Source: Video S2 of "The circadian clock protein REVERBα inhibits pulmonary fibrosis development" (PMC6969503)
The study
The authors give mice bleomycin through the trachea to induce lung fibrosis, keep precision-cut lung slices alive in culture, and follow the circadian clock in them. They delete clock genes in chosen cell types to test what each contributes.

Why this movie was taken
The slice comes from a CCSPicre-Bmal1-/- mouse, in which the essential clock gene Bmal1 is deleted in club cells (nonciliated bronchial epithelial cells), harvested 14 days after bleomycin. The mouse carries mPER2::luc, so brightness (greyscale) is bioluminescence reporting the clock protein PER2. Single panel, 2.5x objective, 30-min integration per image; printed clock 0.0 to 71.0 hr, 143 frames, about 0.5 h apart. No scale bar. Fibrotic areas were identified from a bright-field image and are not marked here.

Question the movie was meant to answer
With Bmal1 deleted in club cells, how does the PER2 signal behave over three days in different regions of the slice?

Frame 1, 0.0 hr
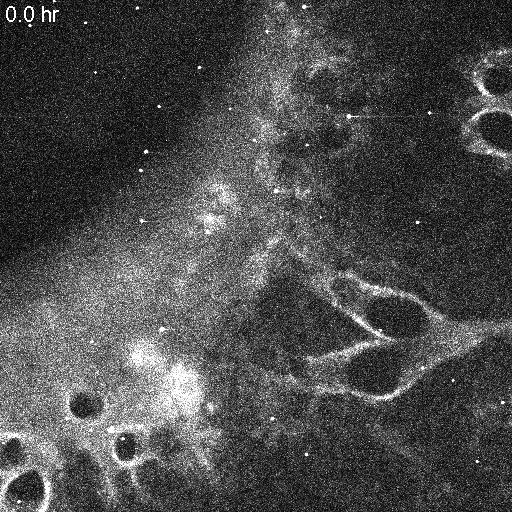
The system is a living lung slice in which each cell can run its own roughly 24-hour clock. BMAL1 with CLOCK normally drives Per2, and PER2 with cryptochromes then represses that drive until the proteins are degraded. The PER2::luc fusion makes light in proportion to PER2, summed here over 30 minutes. In healthy lung slices, club cells lining the bronchioles are known to give a strong rhythm. Deleting Bmal1 there should break their loop, while mesenchymal, immune and alveolar cells keep the gene. The experiment therefore asks whether tissue remodelled by bleomycin keeps time without the club-cell clock.

At the start, PER2 is unevenly distributed. Thin, bright walls surround dark lumens, probably airways cut across or obliquely, though some could be vessels. If they are airways, loss of Bmal1 has not abolished PER2 there: other transcription factors can drive Per2, some club cells may have escaped deletion, and neighbouring smooth muscle may contribute. A broad glowing band along the slice edge, with intense patches near the small rings, suggests dense, cell-rich tissue, possibly fibrotic, whereas the faint areas probably hold sparse, airy alveoli. One frame gives level, not rhythm: a bright wall may be arrhythmic, and a patch may be at any phase.

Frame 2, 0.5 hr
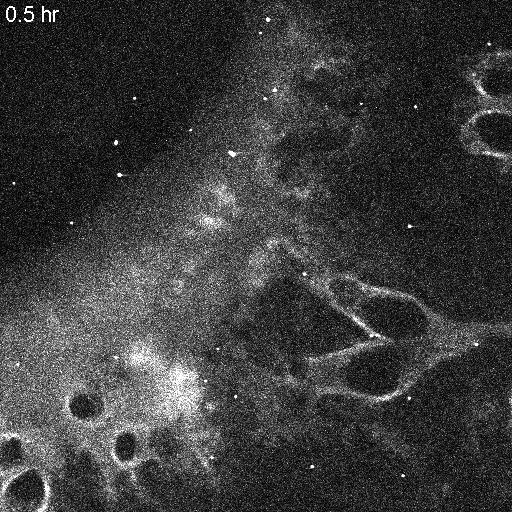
The slice keeps the same PER2 pattern after half an hour, but its glow has already dropped almost everywhere. The same lumen walls, intense patches and broad band are lit, so these levels belong to the tissue and are not noise in a single exposure. The sharp points all appear in new places and are probably cosmic-ray hits, not PER2-rich cells.

The loss is uneven. The band near the small rings and its brightest patch fall by about 8%, the paired rings and the rims of the small rings by about 15 to 18%, and the wedge between the lumens and the upper band by about a quarter or more. The dark area beyond the slice also dims by about a quarter, so part of the fall is probably stray light or luminescence left over from handling. A fall this fast everywhere is hard to assign to PER2 breakdown alone, because 30 minutes is only about a fiftieth of a circadian cycle. Only a decline that continues, and later reverses, would show a clock at work.

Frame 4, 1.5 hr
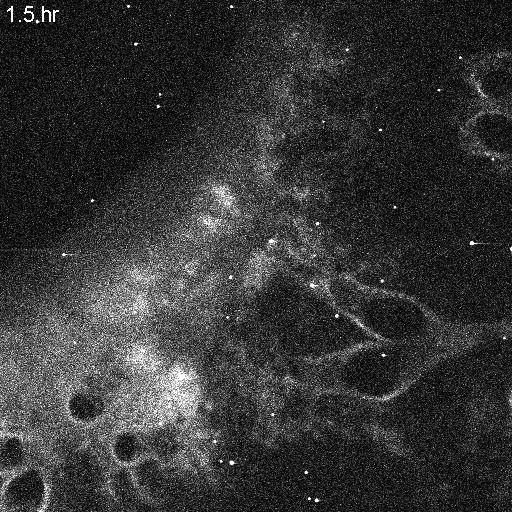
The lumen walls and the dense tissue are beginning to part ways. Over this hour the walls lose PER2::luc signal stepwise, most clearly in the paired rings at the far side of the slice and the walls between the large central lumens, and the rims of the small rings fade too. The dense band and its patches hold steady or brighten slightly, so the dimming suspected there at 0.5 hr has not continued. A background change would affect both regions alike, so it cannot explain this split, though a small focus shift could blur thin walls more than thick tissue.

If the loss is real, PER2 in the walls is being degraded faster than it is made. One possibility is a clock-independent pulse: fresh medium or glucocorticoid is known to induce Per2 acutely in other cultures, and that response would now be fading. Alternatively, wall cells that still have BMAL1 may be in their falling phase. Only a later recovery would favour a clock.

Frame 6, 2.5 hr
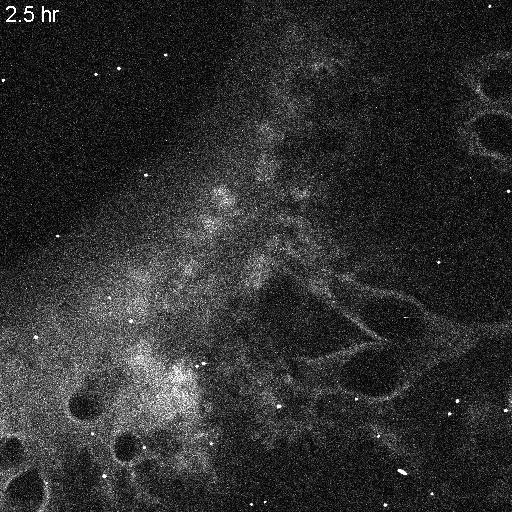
The fall in PER2::luc now reaches the dense tissue as well as the lumen walls. The band along the slice edge and its intense patches lose about a tenth of their light by 2.0 hr and about 15 to 20% by 2.5 hr, while the paired rings and central walls keep fading by about a fifth. The space beyond the slice changes little, so a drop in background light probably does not explain the loss. The split I described at 1.5 hr now looks more like a delay of an hour or so than two opposite behaviours.

PER2 breakdown is probably outpacing synthesis in many cell types, most likely including mesenchymal and immune cells that keep BMAL1. Culture handling could have given them a shared pulse of Per2 that is now decaying, or reset their clocks to a similar falling phase; in other tissues, medium treatment alone can shift PER2::luc phase strongly (PMC3479129). A change in temperature or luciferin supply could also dim luciferase everywhere without PER2 changing. The patches beside the small rings remain brightest, so regional differences in level persist.

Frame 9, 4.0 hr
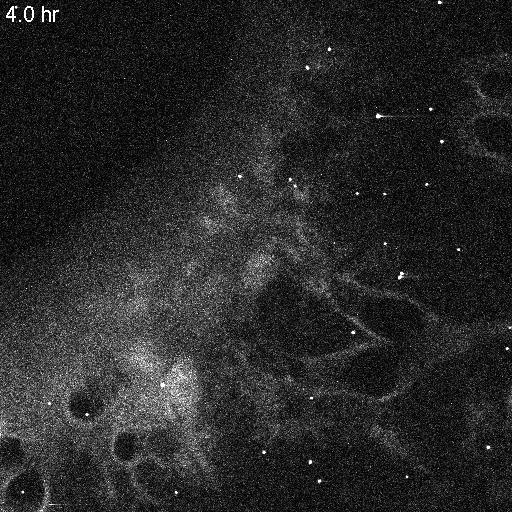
PER2 continues to run down across most of the slice, so loss is still outpacing synthesis in both the airway-like walls and the dense tissue. The paired rings are now faint and broken, and the walls between the central lumens have thinned. The band along the slice edge and the patches in its upper part dim gradually over the 1.5 hours. A slow slide like this fits protein turnover, since PER2 is known in other cells to have a half-life of hours, though falling luciferase activity would look similar.

One small area departs from the trend: the dense patch at the tip of the large central lumen holds its signal, or gains slightly, while its neighbours fade. A slice-wide drop in luciferin or temperature would not readily spare it, so cells there are probably at a later phase or making more PER2, although a local focus shift is possible. The tissue beside the small rings has dimmed but remains brightest. With no trough yet, a clock-driven fall and a decaying culture response remain indistinguishable.

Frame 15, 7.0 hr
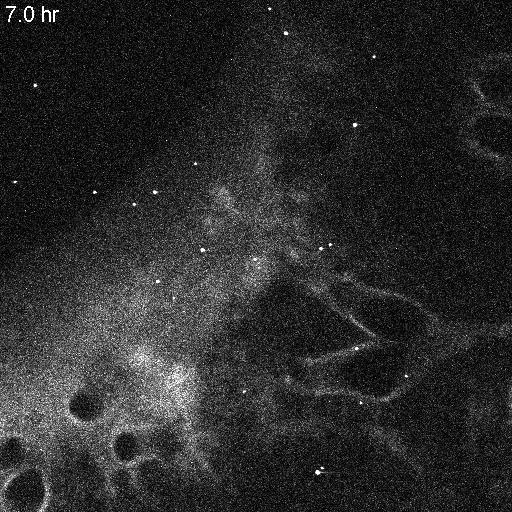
PER2 has passed a low point across most of the slice and is accumulating again, so synthesis now outpaces breakdown in both tissues. The low comes at about 4 to 5 hr in the central walls, the small-ring rims and the dense band alike. By 7.0 hr the central walls have regained about a fifth of their light, the small-ring rims about a third, and the dense band 10 to 20%. The paired rings lag: they keep fading to about 5.5 hr and have only just turned. A decaying culture response or luciferin running out would not by itself produce this rise, and slight refocusing could sharpen thin walls but not brighten the diffuse band.

The patch at the tip of the large central lumen, which held out at 4.0 hr, also brightens by nearly a fifth, so it rejoins its neighbours and does not run opposite to them. A shared low at this time probably reflects conditions common to all cells, such as medium change resetting or transiently inducing Per2, more than coupled clocks. Cells that keep BMAL1 may be starting a clock cycle here, but one trough cannot establish a 24-hour rhythm.

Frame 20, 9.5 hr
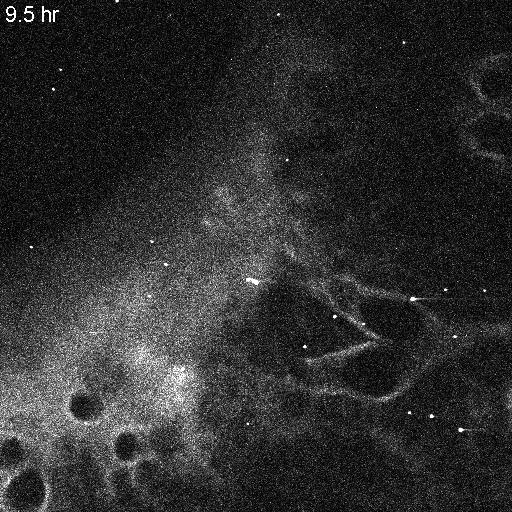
PER2 keeps accumulating in both tissues, and the recovery that began near 4 to 5 hr has become strong in the dense tissue. Between 7.0 and 9.5 hr the diffuse band gains about a fifth and the central walls about a quarter, while the space beyond the slice stays dark. The small-ring rims gain somewhat less, and the paired rings have barely left their low. None of these tissues has yet turned down.

The gain is uneven. The intense patches rise by only about a tenth and stand out less as their surroundings catch up, and the patch at the tip of the large central lumen merges into the brightening band although it too is slightly brighter. Cells in the patches may be at a different phase or simply have a weaker rhythm. Most of the band's rise probably comes from mesenchymal, immune or alveolar cells that keep BMAL1, although the glow does not identify cell types. A regional fall and rise fits a clock better than a decaying culture response, but a peak and a second trough are still needed.

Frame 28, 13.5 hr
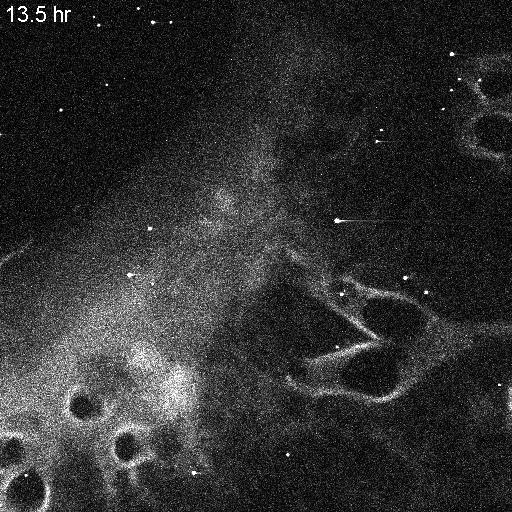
PER2 in the dense band reaches a high and levels off, while the lumen walls keep accumulating it. The main band gains until about 12 hr and is flat by 13.5 hr, some 60% above its low in the part near the slice edge. The tissue at the tip of the large central lumen turned earlier: it peaked near 10.5 to 11 hr and has since lost about an eighth of its light. Over the same four hours the central walls and the paired rings gain almost half, and the wedge between the lumens brightens as well.

Because the broad wedge rises along with the thin walls, refocusing alone does not explain the gain. Opposite trends beside the lumen tip argue against one luciferin or temperature effect. The walls' rise may come from BMAL1-positive cells such as smooth muscle or escaped club cells, or from Per2 expression that does not need BMAL1. The band's high comes only about nine hours after its low, somewhat short of half a day, so the first swing may partly be a culture response. From about 12 hr a short, thin strip also starts to glow along the outer slice margin.

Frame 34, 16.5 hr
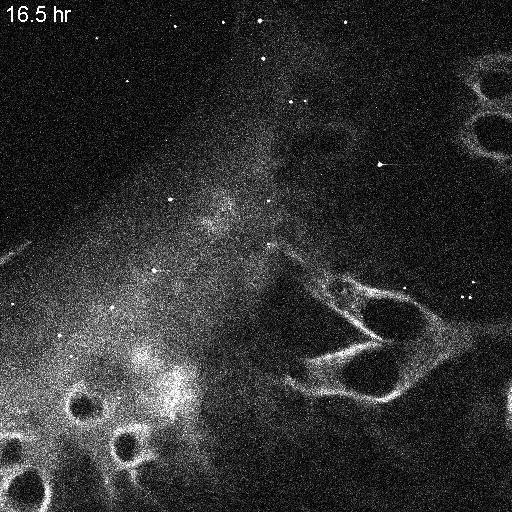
The lumen walls build up PER2 quickly while the dense band begins to run down, so the two tissues move apart. Over three hours the central walls, the tissue wedged between their lumens and the paired rings each gain 35 to 40%, whereas the band loses 5 to 10% and the tissue at the tip of the large central lumen about as much. The walls have now risen for about 12 hours since their low near 4 to 5 hr. That is half a circadian cycle, yet the rise shows no sign of slowing, so a strict 24-hour rhythm would have to peak now.

The band began recovering together with the walls, gained about half again in brightness, then turned down near 13 hr. Its cells, which mostly keep BMAL1, are probably on a different and faster course than the wall cells. The intense patches do not follow the band in which they lie: they brighten slightly, as the walls do. In lung slices, deleting a receptor gene with a CCSP driver changes the bronchiolar PER2 response but not the parenchymal one (PMC6355062), so much airway light probably comes from club cells. Their slow rise here may reflect Per2 driven without BMAL1.

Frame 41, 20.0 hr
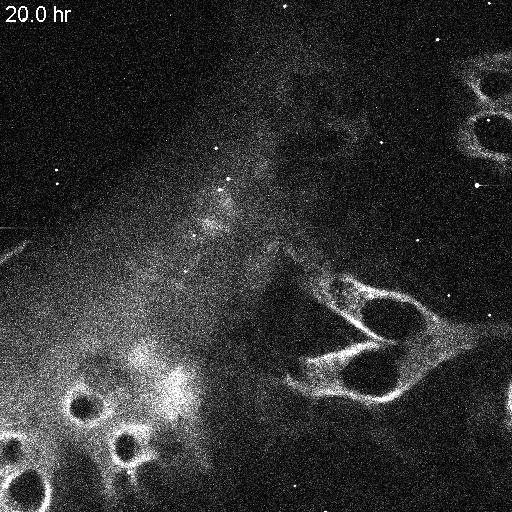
The lumen walls are still accumulating PER2, so synthesis there continues to exceed breakdown some 15 hours after their low. The central walls and the wedge between their lumens gain about a quarter between 16.5 and 20.0 hr, the paired rings almost a third and the small-ring rims about an eighth, without a plateau. In a working clock PER2 with cryptochromes should by now be repressing its own gene. A rise this long suggests that the loop is slow or ineffective in these cells, as loss of Bmal1 might cause, but a late phase could also delay the peak.

The dense band keeps losing PER2 gradually, by about a tenth, so its fall is now some seven hours long. The intense patches beside the small rings gain slightly within it and follow the walls more than the band. A slice-wide loss of luciferin would not dim one tissue while its neighbour brightens. Neighbouring cells therefore differ in how they make or remove PER2, and the cells in the dense band behave more like a tissue in the falling phase of a clock.

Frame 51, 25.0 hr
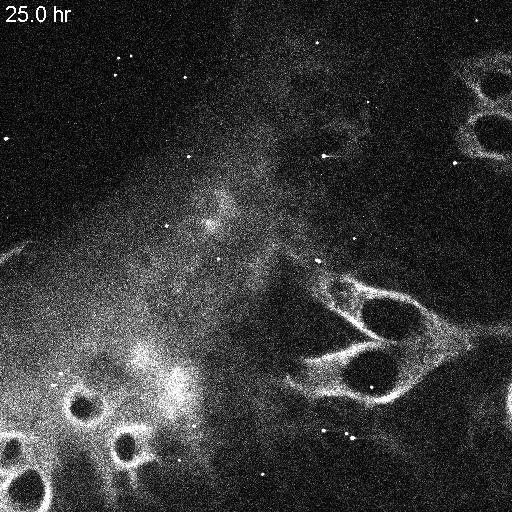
The two tissues change course: the lumen walls reach a high while the dense tissue stops losing PER2 and begins to regain it. The central walls and paired rings gain only slightly after 20 hr and are level from about 22 to 25 hr, so synthesis and breakdown there have come into balance. The wedge between the lumens and the small-ring rims still gain a little. The wall high comes about 19 hours after the low near 4 to 5 hr, longer than half of a 24-hour cycle.

The diffuse band stays low from about 20 to 23 hr, then brightens modestly by 25 hr. The tissue at the tip of the large central lumen and the strand leading from the wedge gain more, about a fifth and a third. BMAL1-positive mesenchymal, immune or alveolar cells probably drive this second rise. The band's two lows lie about 16 to 17 hours apart, so the first dip was probably partly a response to culture. The intense patches still rise slightly, although their brightest points saturate, which compresses any change. Tissues turning in different directions cannot be explained by luciferin supply or temperature alone.

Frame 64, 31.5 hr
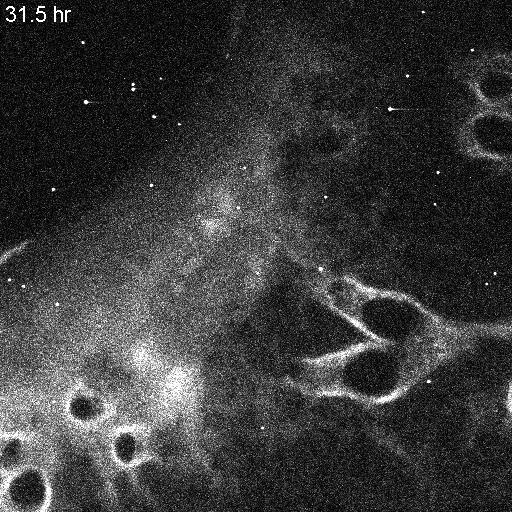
The lumen walls have now turned down, so PER2 breakdown outpaces synthesis there while the dense tissue gains it. The central walls lose about an eighth and the paired rings about a seventh over 6.5 hours. The wedge holds until about 28 hr and then starts to fade, and the small-ring rims fade least, by about 5%. One low, a long high and a fall could be a clock with a long or late cycle, but could equally be a single slow rise and relaxation. A second low at about a day after the first, near 29 hr, has not come.

The dense tissue is in its second rise. The diffuse band gains about an eighth and is near its high at 30 to 31.5 hr, and the tissue at the tip of the large central lumen gains about a quarter. The faint, probably alveolar tissue brightens by about a third and the strand leading from the wedge by about half, so the walls' loss is not due to failing luciferin. BMAL1-positive cells outside the airway lining probably drive this shared rise. The intense patches stay level, again unlike the band around them.

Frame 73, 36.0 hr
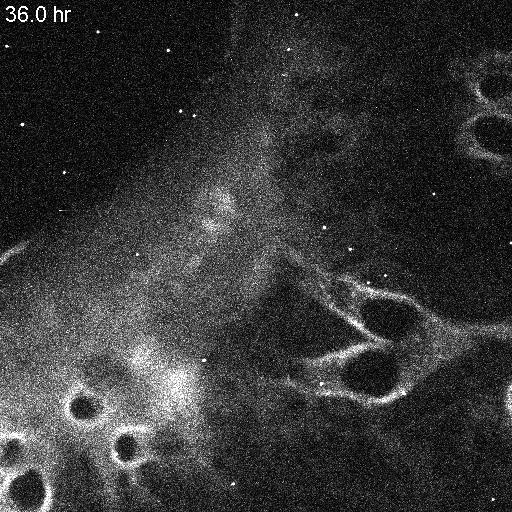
The dense tissue has passed its second high, so PER2 is now declining in both tissues. The diffuse band holds to about 33 hr, then dims gently, losing a little under a tenth by 36.0 hr, and the intense patches lose slightly less. Its highs, near 13 hr and around 31 hr, lie about 18 hours apart, a little longer than the 16 to 17 hours between its lows. Both intervals are short for a circadian cycle, so the first swing was probably disturbed by culture while the second may be a clock emerging, probably in cells that keep BMAL1. The faint alveolar tissue above the central lumens is still level or rising and runs slightly later.

The lumen walls are still running down. The central walls and the wedge lose about a seventh, the paired rings about 7%, without a trough, already about 31 hours after their low near 4 to 5 hr. A strict 24-hour rhythm would have turned by about 29 hr, so the walls either cycle slowly or are not cycling. The small-ring rims also decline, by about 5%. With both tissues now falling, waning luciferin could contribute; a renewed rise would argue against it as the main cause.

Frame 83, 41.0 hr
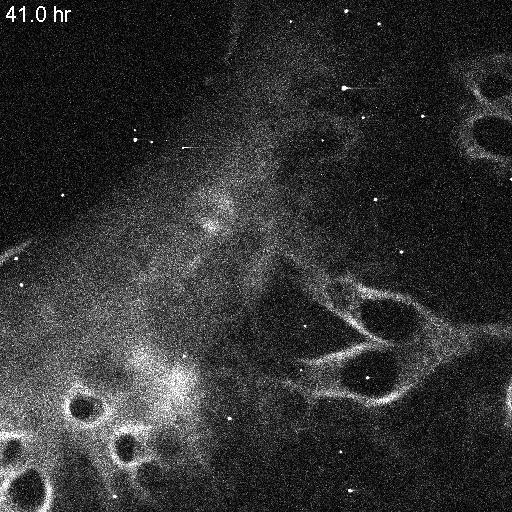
PER2 keeps falling in both tissues, but faster in the dense tissue than in the lumen walls. The diffuse band loses about an eighth over the five hours, and the strand leading from the wedge more than a quarter, while the intense patches lose about 6% and stand out from the band. The central walls, the wedge and the paired rings each lose about 7 to 8%, more slowly than before 36 hr, and none of them recovers. The small-ring rims lose about 4%.

The walls look clearer against the fading band around them, but that is contrast, not new PER2. Their decline has now run about 17 hours beyond the end of their high, so the expected 24-hour turn has still not appeared. If they are airways, club cells without BMAL1 may simply be relaxing toward a steady level. Because every region falls, waning luciferin could contribute to the loss. It does not easily explain why neighbouring tissues fall at such different rates, which fits a BMAL1-positive clock in its falling phase in the dense tissue and a slow drift in the walls.

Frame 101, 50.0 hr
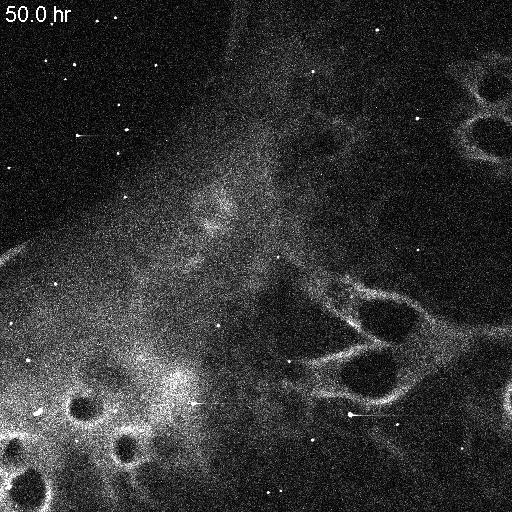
The dense tissue stops losing PER2 and starts to regain it, while the lumen walls go on declining without a new high. The diffuse band reaches a low near 44 to 45.5 hr, then gains about 5% by 50.0 hr. The faint, probably alveolar tissue turns up more clearly, by about a quarter, and the strand leading from the wedge by a sixth. The lows near 21 and 44 to 45 hr are about 24 hours apart, so this tissue now keeps circadian time, probably driven by BMAL1-positive cells outside the airway lining. The intense patches continue a slow fall and merge more into the band.

The central walls lose about a tenth over the nine hours, and the wedge and the small-ring rims about as much. The paired rings are nearly level, with a gain near 48 hr too small to call a peak. No wall has made a second low-and-high since its single broad high near 24 hr. If the walls are airways, loss of Bmal1 may have left them making PER2 without a sustained rhythm. A rise in alveolar tissue while the walls fall argues against waning luciferin as the only cause.

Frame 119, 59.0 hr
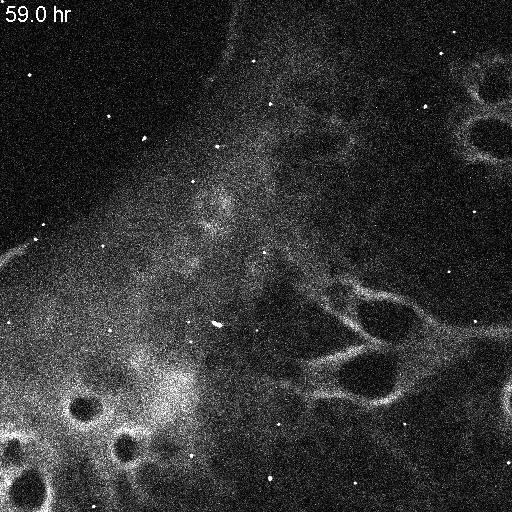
The dense tissue passes a third, low PER2 high. The diffuse band gains only slightly to about 54 or 55 hr and has just begun to lose PER2 by 59.0 hr. The strand leading from the wedge shows the same turn more clearly: it brightens by about a fifth to 56 hr, then falls back. The faint alveolar tissue also peaks near 56 hr. These highs follow those near 31 hr by about 24 hours, which supports a circadian clock, probably in cells that keep BMAL1. The swing in the band is much smaller than before, perhaps because cells drift out of phase with one another, as is known in other cultured tissues, or because individual loops weaken.

The lumen walls do not take part. The central walls, the wedge and the small-ring rims drift down by about 5% and the paired rings stay level, with no turn near 56 hr. The intense patch beside the small rings also drifts down by about 4%, and the patch at the tip of the large central lumen loses more. The walls' steady drift fits falling substrate or slow relaxation better than a damped rhythm that should still show a shallow rise.

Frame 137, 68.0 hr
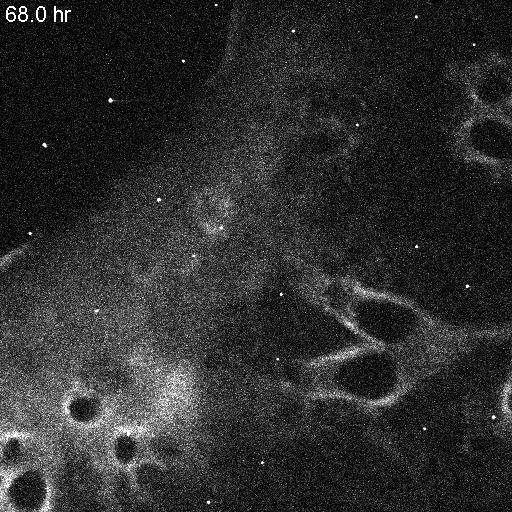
PER2 in the dense tissue drifts down again, so breakdown slightly exceeds synthesis there. The diffuse band loses about an eighth over the nine hours and the strand leading from the wedge about a third, and both are level by about 68 hr. The band's earlier lows near 21 and 44 to 45 hr predict another at about this time, so the fall fits the BMAL1-positive clock proposed earlier, but no upturn has yet confirmed the trough. The intense patch beside the small rings dims by about a tenth. The patch farther up the band has resolved into a small ring around a darker centre, so that one probably encloses a lumen.

The central walls, the wedge and the small-ring rims continue their slow drift, losing about 6 to 8%, and the paired rings lose slightly more. About 44 hours have passed since the walls' only clear high, time for nearly two circadian cycles, and neither has appeared. If the walls are airways, the cells there probably go on making PER2 without a coherent clock, although unsynchronized cells would look the same in summed light. Falling substrate could add to the shared decline.

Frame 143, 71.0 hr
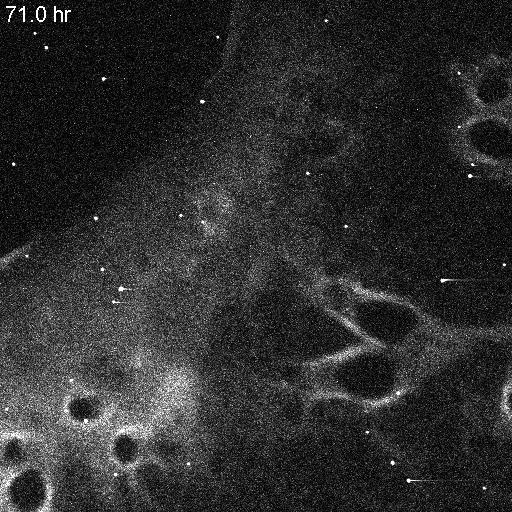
The slice ends with PER2 almost steady. Over these three hours the dense band, the strand leading from the wedge, the central walls and the paired rings stay level within a few per cent, and the intense patch dims slightly. The trough expected in the dense tissue about a day after 44 to 45 hr is therefore plausible, since its fall has stopped, but the recording ends before an upturn can confirm it.

Over three days the dense band and the faint tissue around it showed repeated PER2 lows and highs, about 24 hours apart after an irregular start, so deleting Bmal1 in club cells did not abolish cycling there, probably because other cells keep the gene. The lumen walls behaved differently: they fell, rose to one broad high about 19 hours later, then declined slowly for almost two days without a second cycle. If they are airways, this fits loss of a coherent club-cell clock while PER2 production persists, although culture effects or loss of synchrony could contribute. Without cell markers, the movie cannot show which cells make the wall signal or whether the dense tissue is fibrotic.

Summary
The slice's cells make PER2, which with cryptochromes represses its own BMAL1/CLOCK-driven gene until it is degraded. In club cells Bmal1 deletion should break this loop; other cells keep the gene. PER2 light first fell everywhere and reached a shared low near 4 to 5 hr. After that the two tissues separated. The diffuse dense tissue was high near 13 hr, low near 21 hr, high near 31 hr, low near 44 to 45 hr, weakly high near 54 to 56 hr and low again by about 68 hr. Its first swing was short, but the later lows are about 24 hours apart. Faint alveolar tissue and the strand beside the wedge followed the same schedule. The lumen walls instead rose for about 19 hours to one broad high near 24 hr (about 27 hr in the small-ring rims and the wedge), then declined slowly to 71 hr with no second cycle. The walls therefore kept making PER2, while a damped daily rhythm persisted in surrounding tissue, probably in cells that keep BMAL1.

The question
The movie answers in large part. The PER2 signal persists in every region. After 20 hr the dense band keeps a rhythm near 24 hours of about 8% of its mean level, and alveolar tissue and the strand 15 to 20%, whereas the lumen walls show only about 1.5 to 3.5%. The study's other two slices give a comparison. In the wild-type slice, ring walls and dense tissue cycle together, with lows near 16 and 40 hr and highs near 26 to 28 and 50 hr, and a wall rhythm of about 10 to 13%. In the slice with Bmal1 deleted in Pdgfrb-lineage cells, ring walls also cycle, by 13 to 21%. Loss of the daily wall rhythm here thus fits loss of the club-cell clock, with cycling outside the walls preserved. In other lung slices, altering a gene with a CCSP driver changed the PER2 response of bronchioles but not of parenchyma (PMC6355062), which supports club cells as a main source of airway light. There is one slice of each genotype, no cell markers and no marked fibrosis, so the movie cannot prove that the dense rhythm is fibrotic tissue or measure how variable the effect is.

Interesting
First, the intense patch beside the small rings lies in the dense band but follows the walls: it is high near 28 hr, shows no dip near 21 hr, and then drifts down. It may be airway epithelium cut obliquely; the patch farther up the band later resolves into a small ring. I am moderately sure of the time course, although its brightest points saturate, and unsure of the identity. Staining the recorded slice for club-cell and smooth-muscle markers would test it.

Second, the walls lost half of their light in about 2 hours at the start, the dense tissue in about 5, then the central walls rose about fourfold. The wild-type walls did not show this deep early fall and large rebound. Slice preparation may have induced Per2 acutely, and without BMAL1 the response may be larger or less well controlled. This is a guess. Repeating the medium change or giving glucocorticoid, beside a constitutive luciferase control, would separate PER2 from luciferase effects.

Third, a thin strip at the outer margin starts to glow at about 12 hr and brightens to about 34 hr; a second edge line is visible by about 30 hr. Pleural mesothelium or migrating cells could produce PER2 there, but slow slice movement or scattered light is possible. I am unsure. Bright-field tracking and mesothelial staining would help.

